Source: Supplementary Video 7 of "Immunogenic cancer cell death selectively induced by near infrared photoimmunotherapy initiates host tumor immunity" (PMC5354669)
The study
The authors examine what happens to cells when an antibody carrying the light-activated dye IR700 binds a surface protein and near-infrared (NIR) light is applied. They use live 3D microscopy to follow cell shape, volume and contents, alongside immunological assays.

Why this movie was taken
It is a control for the treated-cell movies. It shows a 3T3-HER2-GFP cell (mouse NIH3T3 fibroblast line carrying the HER2 gene) with no NIR exposure. The video caption says the cell was not treated with trastuzumab-IR700; the figure legend is less clear on this. Green is GFP inside the cell. It is a volumetric view from dual-view light-sheet microscopy (diSPIM, 488 nm excitation), single panel, one volume every 5 s. The printed clock, read as min:s, runs from 00:00 to 24:45. Scale bar 50 µm.

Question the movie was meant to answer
Without the therapy, do the cell's volume, shape or GFP signal change over the imaging period, and if so how and when?

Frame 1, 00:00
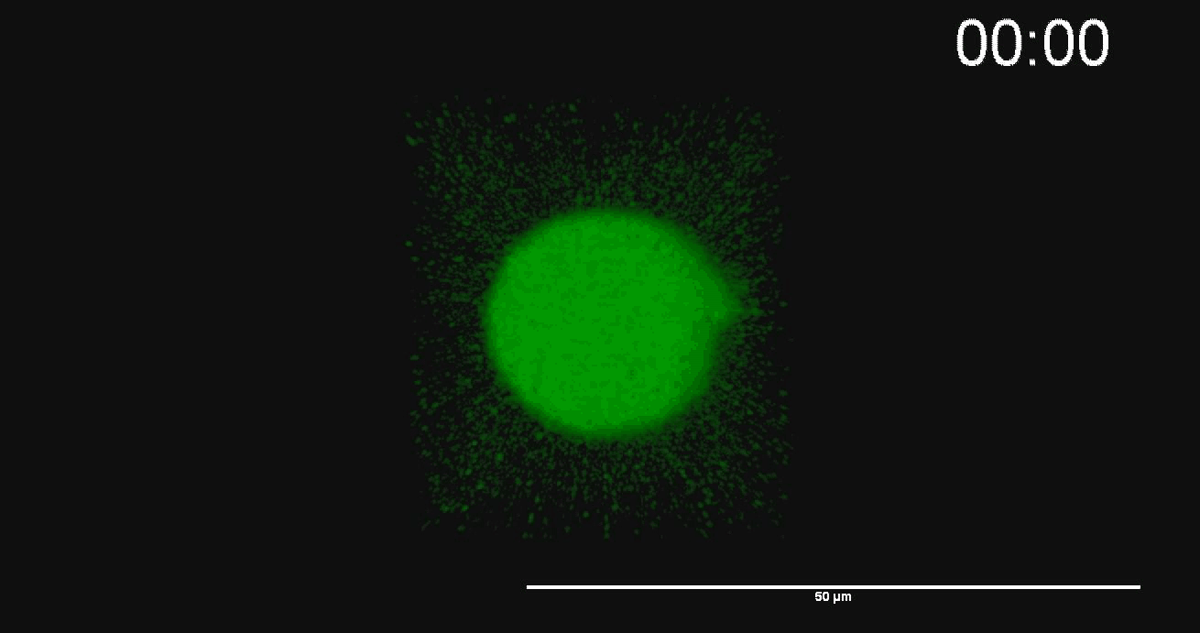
The fibroblast is holding its GFP behind an intact plasma membrane, the baseline that this control tests. GFP is a soluble protein of about 27 kDa, too large to cross an undamaged membrane, so the signal filling the cell body right up to a continuous edge argues against any large breach. Cell volume is a second readout: ion pumps, chiefly the Na⁺/K⁺-ATPase, offset the osmotic pull of trapped proteins and other solutes, so a membrane that becomes leaky to ions lets water in and the cell swells, often before protein escapes. The therapy is thought to damage the membrane where the antibody–dye conjugate sits on HER2. Here no NIR light is given, so any change must come from the cell's own behaviour or from the imaging itself, such as 488 nm bleaching.

At the start the cell is nearly spherical, roughly 19 µm across, with one small tapered point on its flank. NIH3T3 cells normally spread flat, so this one is probably recently plated, loosely attached or preparing to divide; a single frame cannot separate these. The point may be a retraction remnant or a nascent protrusion. No nucleus stands out, as expected when GFP also enters it and the volume is projected. The surrounding speckle is probably background noise, not leaked GFP.

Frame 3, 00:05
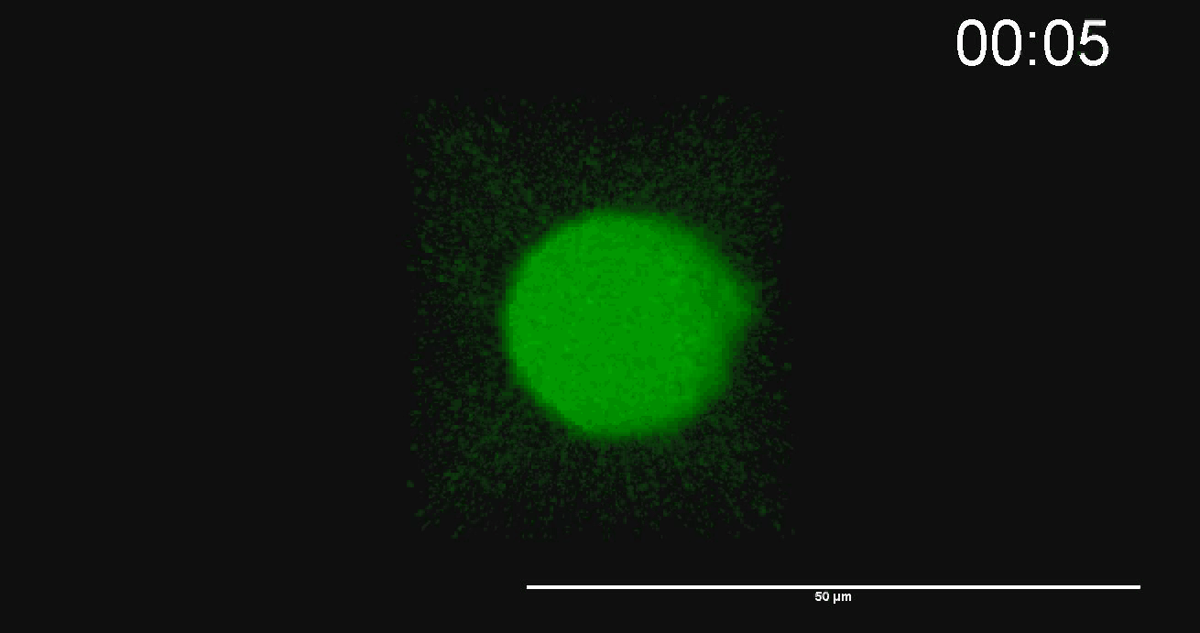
The fibroblast keeps its volume and its GFP over these 5 s, so nothing here suggests a leaky membrane. The cell body spans about the same height and nearly the same width as before, the GFP inside is about equally bright, and no cloud of signal builds up around it.

What does change is position: the whole cell, tapered point included, moves about 1–1.5 µm toward the side bearing the point. That is far faster than fibroblast crawling, which is typically around a micrometre per minute or less, and no lamella forms to pull the cell along. A passive shift is more likely, either a loosely held cell being nudged by fluid or drift between volumes; one step cannot separate these. The point looks slightly broader at its base, but that difference is too small to call protrusion. Because it travels with the body, it is probably part of the cell rather than noise.

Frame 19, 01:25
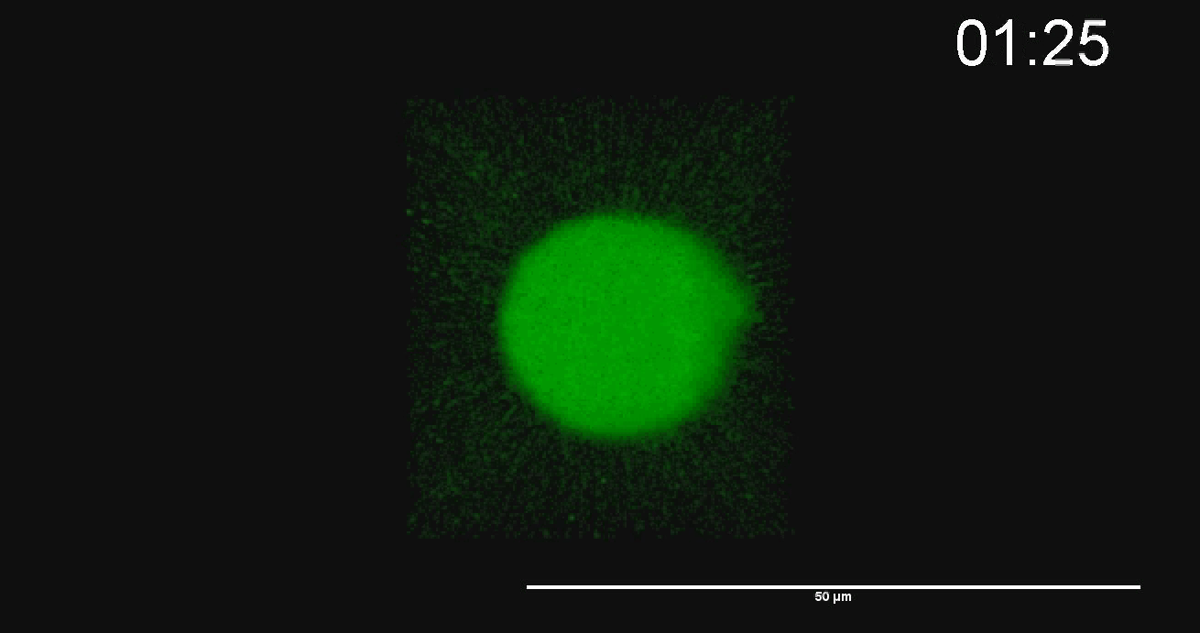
The fibroblast is holding steady: over these 80 s it neither swells nor loses GFP. The body's outline stays within about 0.4 µm of where it was, so any volume change is at most several percent, and no sign of the water entry expected from an ion-leaky membrane appears. GFP looks equally bright throughout, with no detectable bleaching, although the nearly flat signal in this projection could hide a small loss.

The earlier shift does not continue. The cell stays in place, which weakens the idea of steady drift or crawling and favours a single settling or registration step.

The tapered point also persists on the same flank with little change in length. In other cells, blebs usually inflate within tens of seconds and are drawn back by actomyosin over a minute or two, so this is probably not a typical bleb. A retraction remnant or small attachment site, held by cortical actin, fits better, but actin and adhesions are not labelled here.

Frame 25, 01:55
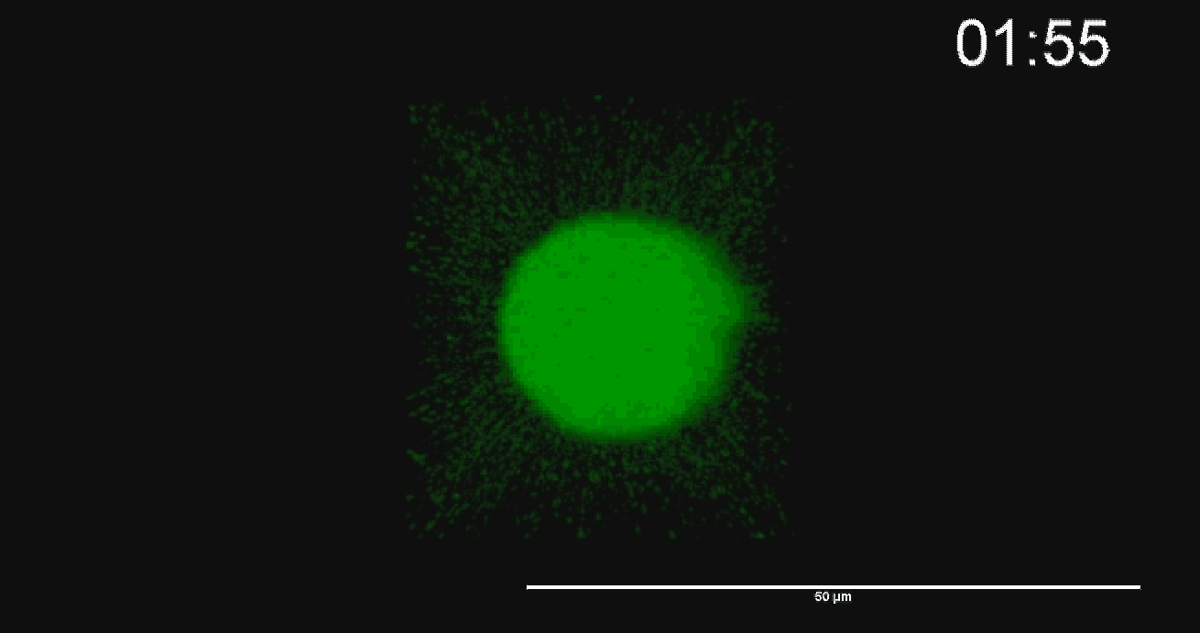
The fibroblast shows no visible response over these 30 s: it keeps its volume, rounded shape and GFP. The body's edge stays where it was from one volume to the next, and no halo of escaping protein forms, so its membrane barrier and osmotic balance still appear intact, within what this projection can resolve. The GFP abruptly looks smoother at 01:55, but the background noise coarsens in the same 5 s step, which points to video encoding rather than protein redistributing or bleaching.

The tapered point also remains on the same flank. Its tip looks slightly fainter and blunter in the last two volumes, which could mean that the cell is starting to draw it in, but the difference is close to the noise for such a thin, dim region. Its persistence still fits a retraction remnant or attachment site better than a short-lived bleb.

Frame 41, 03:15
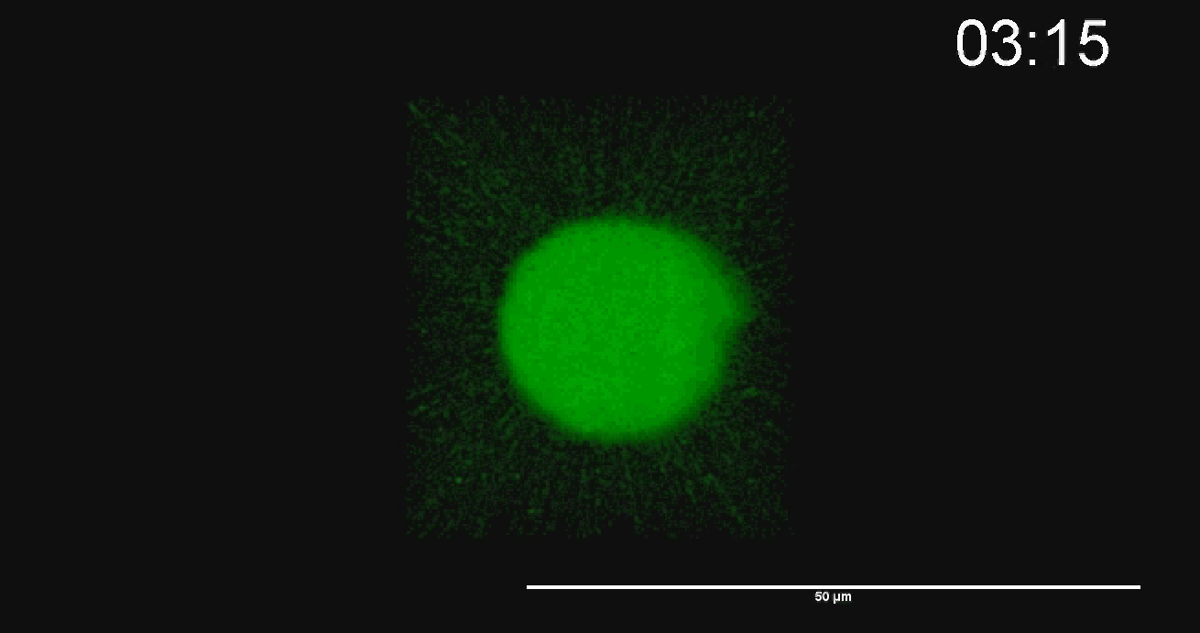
The fibroblast holds its GFP over these 80 s, but its projected outline becomes slightly smaller. Height and width each fall by about 0.2 µm and the outline's area by about 1%, small but several times its scatter between volumes. That is opposite to the swelling expected from an ion-leaky membrane. Slight water loss, a small roll of a not quite spherical cell, or movement in depth could each do it, and one projection cannot separate them. GFP fills the cell about as brightly as before, with no halo outside, so 488 nm imaging has caused no visible bleaching or breach so far.

The tapered point is still on the same flank and again clearly outlined. Its dim tip reaches as far as before, while its brighter base stands about 0.2 µm less clear of the flank, so it may be thinning slightly rather than being drawn in. Having lasted over three minutes, it is probably anchored or held by a stable cortex rather than being a typical bleb.

The cell shows neither a spreading lamella nor a cleavage furrow. Fibroblast spreading commonly takes tens of minutes, so a recently plated or pre-division cell both remain possible.

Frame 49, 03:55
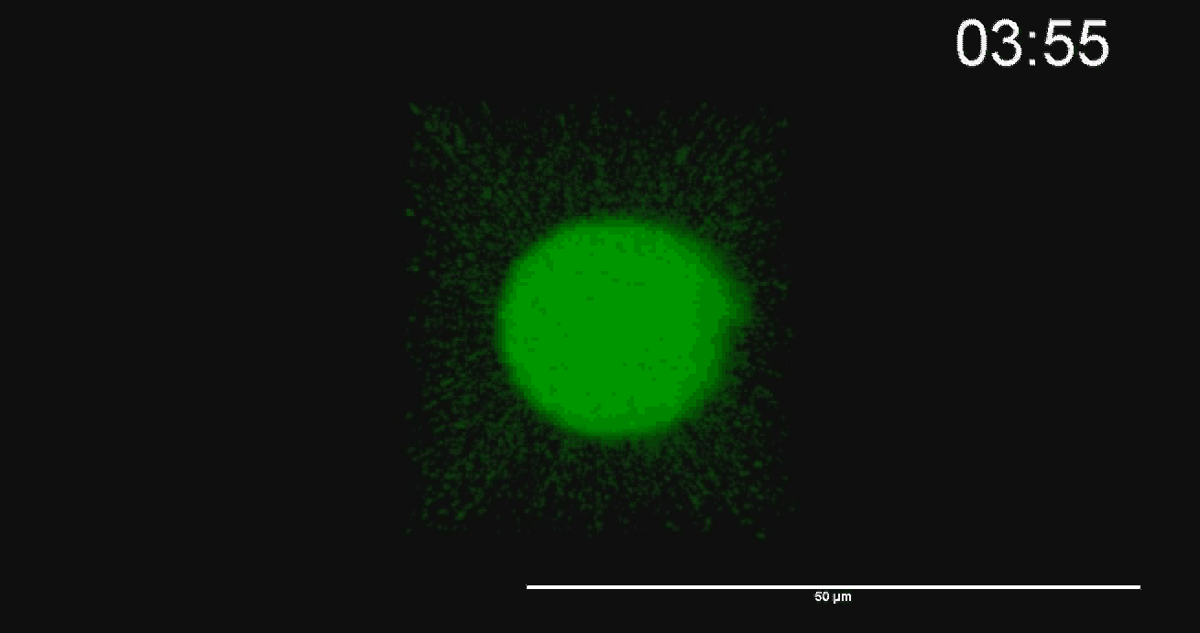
The fibroblast shows no visible response over these 40 s: it keeps its rounded volume and retains its GFP. The body's edges hold their place from volume to volume, and no halo forms outside the membrane. That gives no sign of the water entry or protein escape expected from a damaged membrane, although a volume change of a few percent could still be missed.

The tapered point keeps its position and length through 03:50, then looks blunter at 03:55, just as the GFP inside flattens and the background coarsens. The same combination appeared at 01:55, and the point was clearly outlined again afterward, so this is probably recurring video compression rather than retraction or GFP redistribution. It also gives a likely explanation for the earlier hint that the tip was being drawn in. A lasting remnant or attachment site remains the better guess for the point.

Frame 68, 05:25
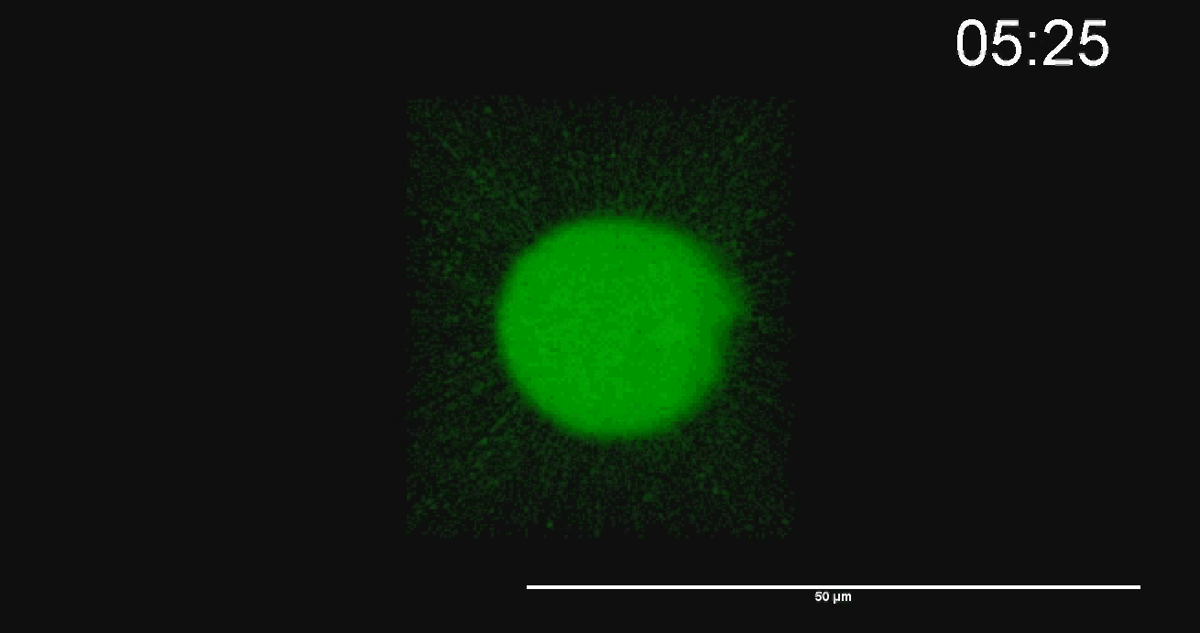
The fibroblast keeps its GFP over these 90 s while its projected outline goes on shrinking very slowly. The outline's area falls by a little under 1%, though no single edge moves more than about 0.2 µm, and the cell slips about 0.1 µm away from its point. No halo forms outside the membrane and GFP does not dim, so five and a half minutes of 488 nm scanning have caused no visible swelling, leakage or bleaching. Mild water loss or slow rolling would each fit a decline this gradual.

The tapered point comes back into outline by 04:05 and persists on the same flank, which supports the reading that its blunting at 03:55 was compression. The shallow indentation just below it looks a little clearer by 05:25, but its depth stays the same to within about 0.1 µm, so nothing here calls for contraction of the cortex.

From about 04:40, GFP looks marginally brighter inside the flank near the point. The patch stays in place, so it may reflect a thicker or more GFP-rich region, but it emerges as the video regains fine detail and is not evidence of protein redistribution.

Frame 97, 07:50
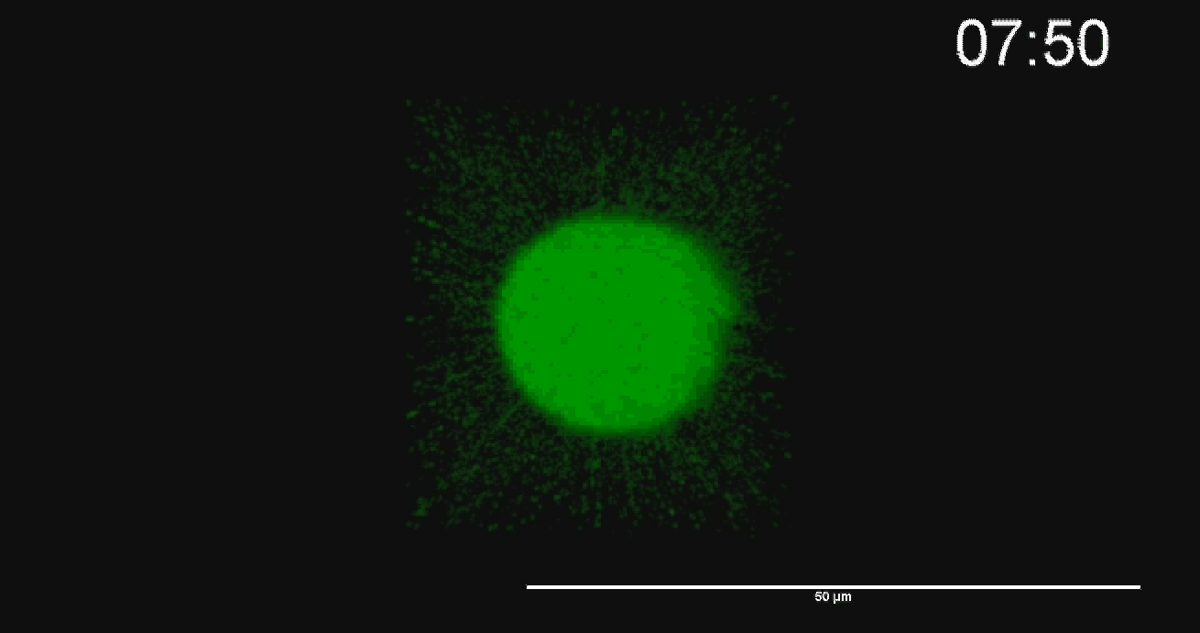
The fibroblast retains its GFP through these 145 s, and its projected outline loses about another 1% of its area. The lower edge moves inward by about 0.25–0.3 µm, already by 07:45, before the heavily compressed volume at 07:50. The upper edge moves about 0.15 µm the same way, so part of this is a small shift of the whole cell and only about 0.1 µm is loss of height. The direction is opposite to the swelling a leaky membrane would cause. No halo of escaped protein forms.

The tapered point blunts at 05:50, is outlined again by 06:15, then blunts at 07:50. GFP flattens at the same moments, about every two minutes as before, which fits periodic video encoding better than rhythmic contraction. The slight indentation beneath the point does not deepen, so cortical contraction there gains no support.

The brighter GFP patch near that flank vanishes and returns with the encoding, joined by another on the opposite side at 06:40. Its disappearance in compressed volumes therefore says nothing for or against a locally thicker or GFP-richer region.

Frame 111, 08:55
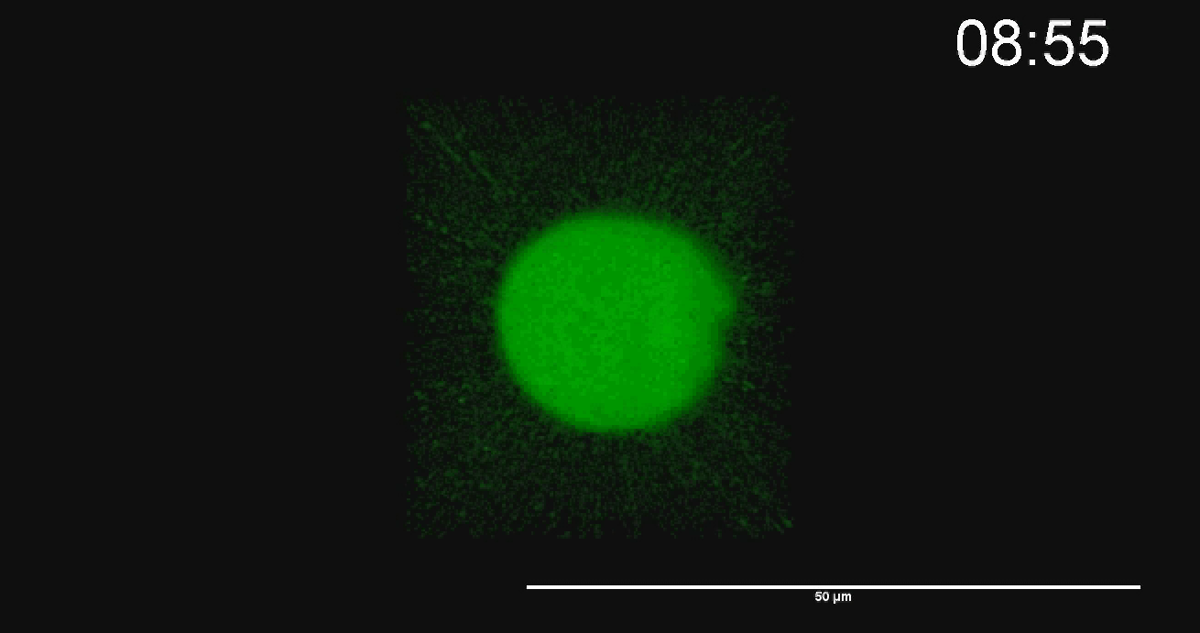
The fibroblast still holds its GFP over these 65 s, but the slow decline of its outline continues. The projected area falls by about another 1%, making it about 5% smaller than at the start, and the whole cell shifts about 0.25 µm toward its upper edge. Small steps that each look like no change are therefore adding up, in the direction opposite to swelling. No halo forms and nearly nine minutes of 488 nm scanning have caused no obvious bleaching. Slight water loss, gradual rolling, settling in depth or tightening of the cortex could each do this.

The tapered point stays on the same flank, but its tip looks rounder by 08:55 while fine detail is present, so the usual encoding explanation fits less well. Its middle part now stands roughly half a micrometre less clear of the flank than at the start. The cell may be slowly remodelling this remnant through its cortical actin, though a roll that turns the point partly toward or away from the viewer would look the same.

The brighter GFP patch near that flank returns from about 08:20 in the same place, compatible with a slightly thicker or GFP-richer region.

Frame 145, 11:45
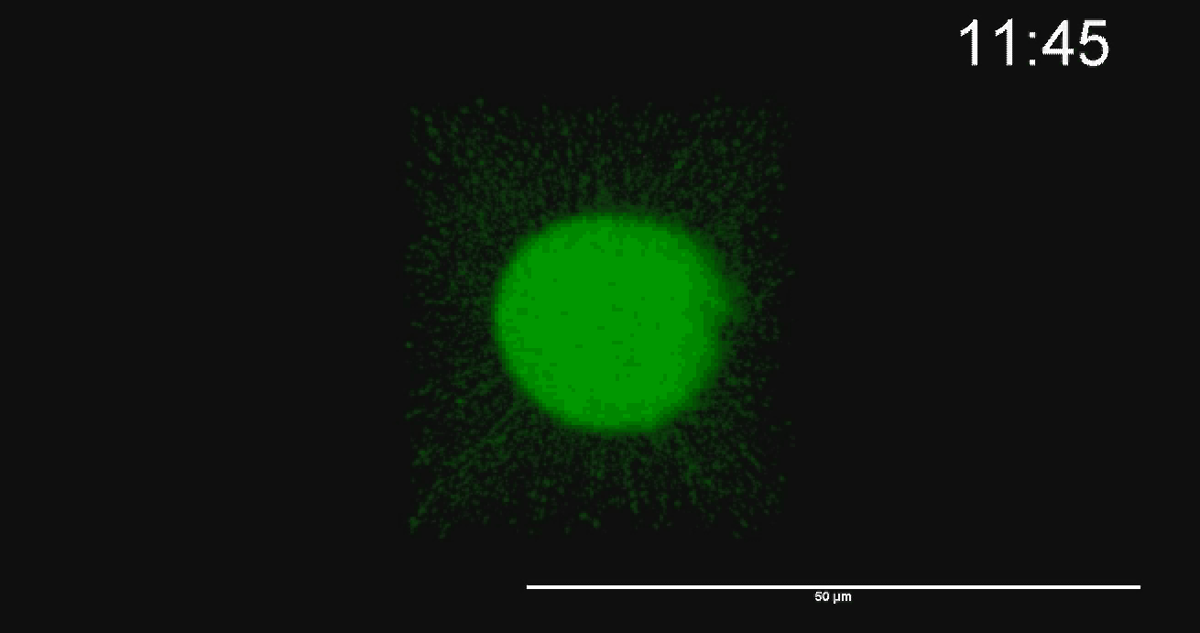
The fibroblast keeps holding its GFP over these 170 s, and its projected outline shrinks more slowly, by a little under 1%, for a total of about 6% since the start. The cell also creeps about 0.2 µm away from its point, while its other edges move by less than 0.1 µm. No halo of escaped protein forms. Nearly halfway through the recording, 488 nm scanning has caused no visible swelling, leakage or obvious bleaching. A decline this slow does not look like a breach, but it could be mild water loss or a roll of a cell that is not quite spherical.

The tapered point remains on the same flank and is still outlined at 10:50 and 11:15. Its dim reach is steady, while its brighter base fades a little further into the flank. At 11:45 its tip seems to reach slightly farther out and its base looks fainter, but GFP detail flattens in the same volume, so this is not evidence of protrusion.

The brighter GFP near that flank is visible again in the more detailed volumes, still compatible with a slightly thicker region there.

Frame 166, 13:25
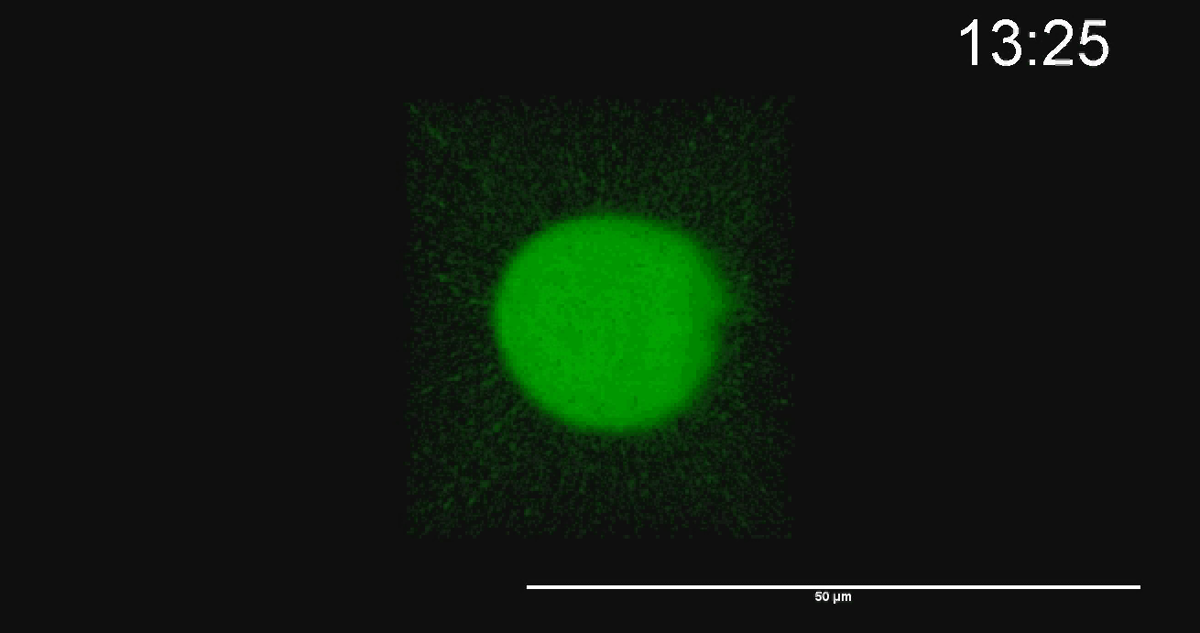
The fibroblast keeps its GFP over these 100 s, while its projected outline gives up a further 0.5–1%, for a total of roughly 6–7% since the start. More than 13 minutes of 488 nm scanning have still caused no sign of membrane leakage, and no halo forms. If the shrinkage were all water loss, equal in every direction, the cell would have lost about a tenth of its volume and its trapped GFP should be correspondingly concentrated. GFP stays within about 2% of its earlier brightness once fine detail returns, so rolling or a change of shape along the viewing direction may explain part of the decline, although slight bleaching could cancel a rise.

The tapered point stays on the same flank. The slight extra reach of its tip at 11:45 fades after 12:05 and does not build again, so the cell gives no sign of starting a protrusion there.

GFP near that flank is again marginally brighter, and by 13:25 a fainter patch also lies on the opposite side, with a slightly dimmer middle. Uneven cell thickness or a GFP-poorer internal region could cause this, but the contrast is too weak to identify a nucleus.

